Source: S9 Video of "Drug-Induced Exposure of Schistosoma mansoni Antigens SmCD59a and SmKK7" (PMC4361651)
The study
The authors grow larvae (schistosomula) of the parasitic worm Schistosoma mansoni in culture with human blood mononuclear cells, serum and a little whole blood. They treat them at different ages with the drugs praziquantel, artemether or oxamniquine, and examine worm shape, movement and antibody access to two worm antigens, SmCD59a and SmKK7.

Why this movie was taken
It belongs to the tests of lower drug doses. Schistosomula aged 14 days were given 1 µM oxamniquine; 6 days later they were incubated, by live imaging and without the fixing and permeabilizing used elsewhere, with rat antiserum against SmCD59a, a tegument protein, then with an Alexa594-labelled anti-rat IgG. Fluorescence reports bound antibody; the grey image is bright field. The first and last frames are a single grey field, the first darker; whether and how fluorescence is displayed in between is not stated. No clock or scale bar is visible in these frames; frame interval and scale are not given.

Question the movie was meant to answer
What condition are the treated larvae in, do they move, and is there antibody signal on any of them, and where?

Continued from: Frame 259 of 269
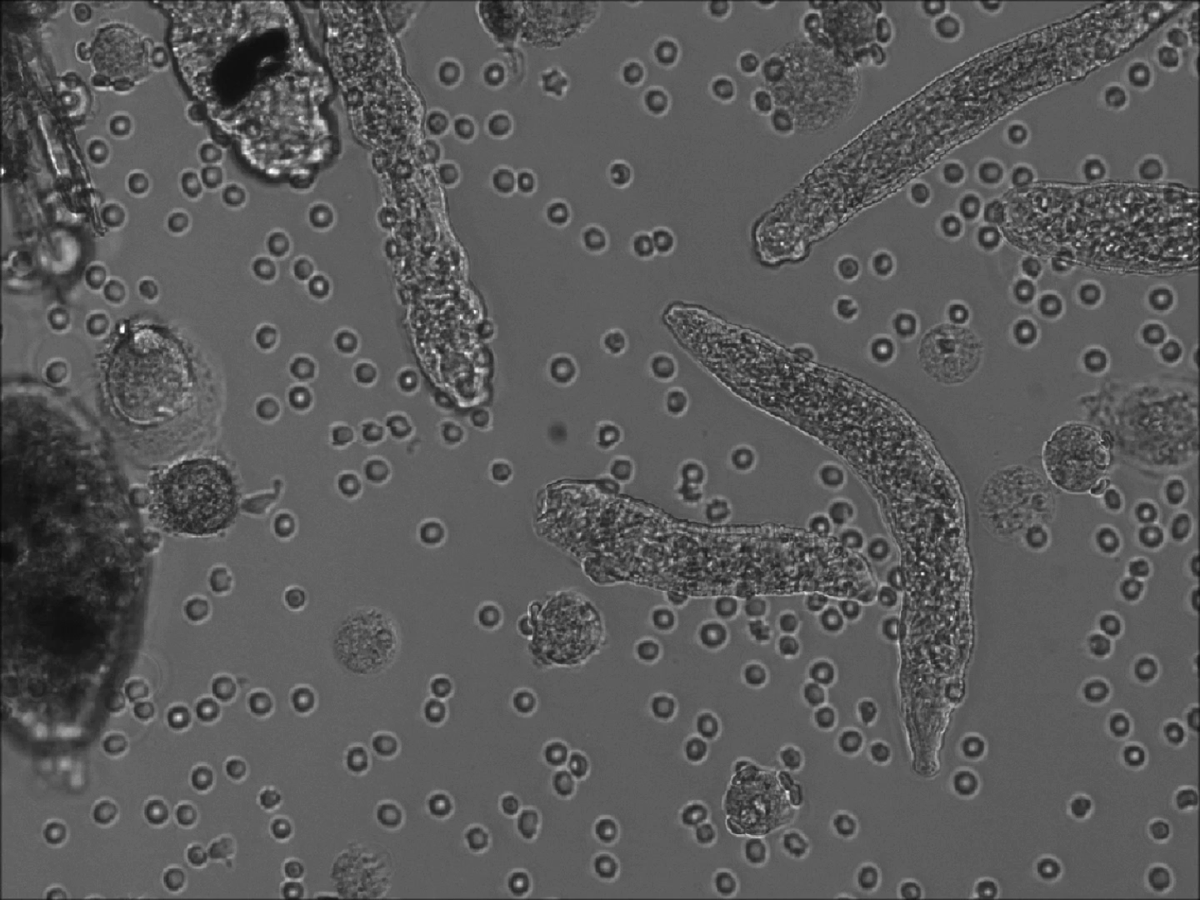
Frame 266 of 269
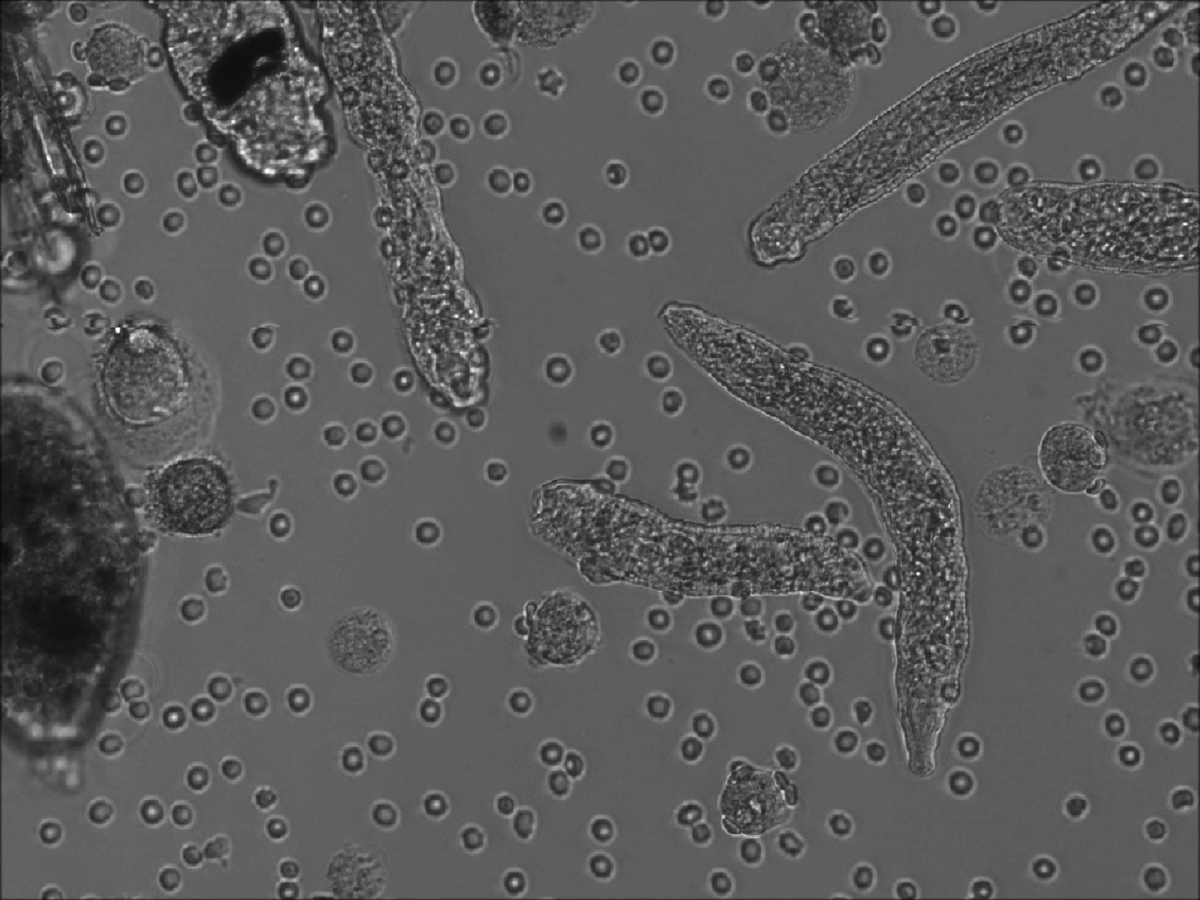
The schistosomula make no resolvable movement of their own over this interval. Every worm, leukocyte and red cell shifts sideways together by about a quarter of a red-cell width, in the same direction as the smaller common shift in the previous bright-field view. This is movement of the sample or stage, not muscle activity. Relative to their neighbours, the antibody-labelled larva keeps its squared blunt end and angular fold, the bent larva keeps its curve, and the gut pigment stays put. The probable macrophage and the dark round cell also keep their contacts beside the large body.

Only one new exposure is shown here, too short a stretch to separate rest from paralysis. The slow steps in the earlier bright field and the contraction and re-extension of the labelled worm in fluorescence make a pause the better reading for the worms that have moved. The large dark body has not moved at any point, which would fit a dead or degenerating larva but does not prove it.

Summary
A schistosomulum's muscle moves its body, while its syncytial tegument protects it and is thought to limit antibody access. Oxamniquine, once activated by a worm sulfotransferase, is proposed to alkylate DNA, proteins and other macromolecules (PMC9323829). Because these larvae were unfixed, anti-SmCD59a should report only reachable antigen.

In bright field (frames 1–70), slender larvae had continuous margins, one broader larva held a black gut mass, and a large dark body was probably degenerating. No larva crawled, but several shifted slowly: the bent larva's narrow end swung outward by about a fifth of a red-cell width (33–70), the slender larva facing its other tip crept along, and the gut mass moved within the pigmented larva, while leukocytes and the dark body stayed fixed. In fluorescence (75–252), one larva carried a thin anti-SmCD59a rim around a dimmer interior. Its blunt end extended (75–122), contracted in one quick step (175), re-extended and bent (by 217), then paused (by 246). Two nearly unlabelled larvae also shifted slightly.

After a blank (253–258), bright field returned. Its worms lie almost exactly where the opening bright field left them, so those views are probably one recording and the fluorescence was taken before or after it. At 266 the whole field shifted, which was not muscle activity.

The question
The movie largely answers it. Most visible larvae look structurally intact, though the large dark body may be a damaged worm. At least one larva is certainly alive, with weak local movement of its blunt end but no crawling (75–217), and at least three others are probably moving slowly (33–70 and 112–246). The same active larva carries anti-SmCD59a along its margin, with a brighter flank spot; the other slender larvae show at most a haze or scattered points. Antibody access therefore can coexist with working muscle. A strand-like body at the edge is at least as bright as the labelled larva, and patches on the dark body match its interior, but these may be nonspecific.

The movie cannot show that oxamniquine caused the exposure or the low activity, because it has no untreated larvae or secondary-only control. In the paper's other movies, solvent-treated larvae are broad, full of dark gut pigment and stretch vigorously, whereas larvae given ten times this dose are collapsed. The larvae here lie between the two, which suggests a partial effect. The slender ones resemble the long, thin lung stage, before the gut becomes clearly visible (PMC6375649), so delayed development may contribute to the difference.

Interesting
1. Antibody reaches one larva while similar-looking, probably moving neighbours stay nearly unlabelled. This could reflect uneven drug activation, developmental stage or surface repair. The difference is clear, though in only one labelled worm; its cause is a guess. Scoring many treated and untreated larvae, with a membrane-integrity dye and control serum, would test it. The rim resembles anti-SmCD59a on fixed larvae in the paper's S5 movie, whereas normal serum (S7) gives much weaker signal, but those were permeabilized worms.

2. The brighter anti-SmCD59a point appears as the lip puckers (175–182) and fades as it flattens (by 206), so folded tegument probably stacks signal. The flank spot persists and travels with the body, so it may be a lesion, an antigen cluster or adherent material. I am moderately sure of the folding. Confocal stacks with a general membrane stain would separate these.

3. Most sharply outlined leukocytes glow diffusely while paler ones hardly do, but the dark round cell and probable macrophage beside the dark body barely glow (70, 75), so outline alone does not predict it. Fc-receptor binding, autofluorescence or antibody entering dying cells could explain the differences. Unstained samples, Fc blocking, control serum and viability and lineage markers would distinguish them.

